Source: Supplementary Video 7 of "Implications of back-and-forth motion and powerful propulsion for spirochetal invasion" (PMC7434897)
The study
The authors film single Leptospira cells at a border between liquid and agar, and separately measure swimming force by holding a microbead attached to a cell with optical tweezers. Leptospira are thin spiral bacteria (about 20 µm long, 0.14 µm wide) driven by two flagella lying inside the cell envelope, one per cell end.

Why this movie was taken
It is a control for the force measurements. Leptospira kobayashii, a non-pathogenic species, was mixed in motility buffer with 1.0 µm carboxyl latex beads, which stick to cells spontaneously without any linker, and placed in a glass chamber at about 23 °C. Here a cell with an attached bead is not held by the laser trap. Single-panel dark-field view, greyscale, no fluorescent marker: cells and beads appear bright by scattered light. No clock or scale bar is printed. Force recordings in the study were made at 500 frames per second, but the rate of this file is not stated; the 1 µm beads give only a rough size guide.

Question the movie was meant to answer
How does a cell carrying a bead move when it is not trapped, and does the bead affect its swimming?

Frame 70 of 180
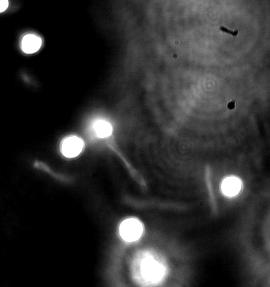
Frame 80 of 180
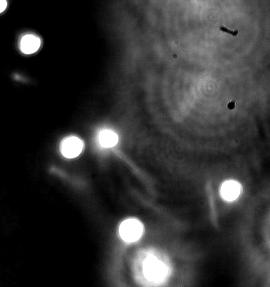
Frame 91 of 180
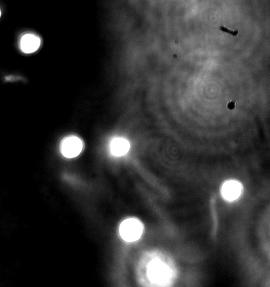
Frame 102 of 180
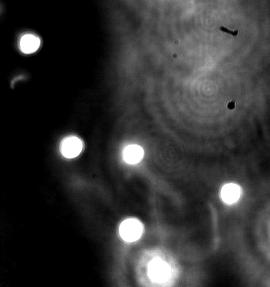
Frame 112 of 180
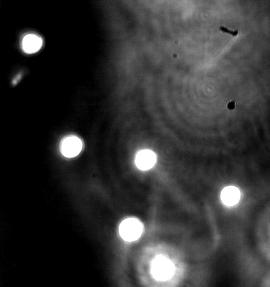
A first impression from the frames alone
The short-looking cell turns slowly one way, in the opposite sense to the blurred filament. Seen: the notes describe this cell as flexing, flipping and changing tilt in place. Across the contact sheets its long axis instead follows a trend. It slopes gently around frames 67-82, lies roughly level at 87-93, tilts up at 102-124, stands nearly upright at 149-159 and leans past upright by 163-180. That is very roughly 140 degrees in one sense, anticlockwise as viewed, while the filament turns clockwise. Both stay nearly in place. Established knowledge: cells with matching ends turn with little net travel. Inference: the gyrating ends of a symmetric cell would press a nearby wall sideways in opposite directions, giving an in-plane torque. The sense would depend on which wall is near, or on whether both ends are spirals or both are hooks. Opposite senses in one field would fit opposite walls or opposite end states, and would argue against swirling flow. Foreshortening and bending make the angle uncertain.

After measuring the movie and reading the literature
One bacterium turns steadily; its partner is tilted
One blurred Leptospira cell makes most of a full clockwise turn at a steady rate without swimming off, while a second, short-looking cell seems to turn the other way but is probably standing steeply on end, so its turn may be only a changing lean.

Leptospira swims when its two ends differ, one spiral and one hooked; when both match, it rotates without travelling (PMC8837006). In this bead-control movie the first reader saw two bystanders turn opposite ways.

What cannot be tested comes first: this file gives no depth, tilt, frame rate or clear view of both ends of either cell, so the cause is open.

The short-looking cell's trend is real in the image. Its axis goes from about -40 to +105 degrees over frames 67-180, with 9 of 9 twelve-frame steps in one sense, whatever the mask. It is not random flipping. But it is uneven, starts only when the cell comes into focus, and the cell drifts by up to its own projected length. It is about 17 pixels long beside neighbours of 40 to 60, with one end sharp and the other faint, and the faint end is often on the other side after frame 165. This looks like a steep cell seen nearly end-on, where a small change of lean swings the projected axis widely. That partly meets the first reader's own refutation condition.

The blurred filament is the stronger finding, in 1 of 5 tracked cells. An angle estimator without tracking memory gives about 300 degrees clockwise over frames 12-163, near 2 degrees per frame; 150 of 152 single-frame angles agree with the tracker. The montage shows it upright, level, upright and level again. Three neighbours change by 10 degrees or less under the same estimator and beads do not circulate, which argues against swirl. One control failed: on a strongly fringed patch the estimator could not follow synthetic lines, though its peaks there were weaker than the filament's (also). The neighbours are swimmers, so there is no second flat, non-swimming cell for comparison.

The proposed mechanism is untested. Opposite walls are unlikely with both cells in one x100 field, though this chamber's thickness is not given. Opposite end states remain possible. Two cells with two signs cannot set a rule.

The paper uses Video 7 only to say beads do not impede swimming; none of its four figures or three supplementary figures plots orientation. Video 6's flat cell turned only 4 degrees; the other clips are unfair tests. Eight literature searches found rotation without migration and wall-driven turning in other swimmers, but no in-plane sense for Leptospira; older work was out of reach. I rate this a modest new case of a known state: one steadily turning cell, plus a tilted one that is not yet evidence.

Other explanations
1. Opposite walls, in-plane torque on both: ~5%. A does not look in-plane. Both are visible in one x100 field; 90 um spacing is stated only for the paper's agar chamber, not for this one. Inference, untested.
2. Same wall, opposite end states (spiral-spiral versus hook-hook): ~12%. Fits the rule that hook and spiral ends gyrate oppositely. B's ends and A's far end are unseen. Not excluded, not shown.
3. A is a truly short cell turning in plane: ~10%. Against: one end fades steadily; cells in the paper's Fig. 1A differ in length by far less than the threefold needed.
4. Swirling flow or field rotation: ~3%. Opposite senses; three neighbours change by 10 deg or less and beads do not circulate.
5. Passive Brownian turning of B: ~10%. Net is about 12 times a random walk of its own steps (tracker data), but the frame rate is unknown so no physical estimate was made.
6. B pivoting on an adhesion near the lower beads or on the glass: ~25%. For: little travel. Against: no end stays fixed.
7. Swap between crossing filaments or fringe artefact in B: ~5%. Crossing in frames 1-25 and overlap near 80-90 are real, but frames 28-78 alone give -105 deg, 51/51 frames agreeing, and 95-163 alone -120 deg, 67/69.

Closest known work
Nearest opened: PMC8837006 (Leptospira motility review, 2022; passages). Same: cells with matching ends rotate without net migration; hook and spiral ends gyrate in opposite senses. Left as new: a measured, steady one-way turn of the long axis for one cell (B). No sense or wall rule for it was found in the passages returned.
PMC7419657 (opened): end gyration and body rotation; some adhered cells stay put; no in-plane sense in the passages returned.
PMC7065911 (opened): nothing relevant returned.
Not opened, abstracts in search results only: PMC7614617 and PMC7067800 (rotating helices near walls); PMC4438609 (E. coli circling near surfaces, sense depends on the surface); PMC6158295 (bipolar Helicobacter suis). Older Leptospira papers (e.g. Goldstein and Charon 1990, cited) were not available here and may describe such turning.

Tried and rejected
A before frame 67 (halo and blur; not used). The continuity tracker for B as sole evidence (poor on synthetic fringes), replaced by a memoryless estimator, which itself fails on strong fringes but passes on dark background and on three real cells. Full 340 deg claim for B narrowed to about 300 deg to frame 163. Flow or field rotation; repeated frames (none). Single flexing frequency in A (top peak 7% of power). Absolute rates and a Brownian estimate (no frame rate or pixel size for this file).

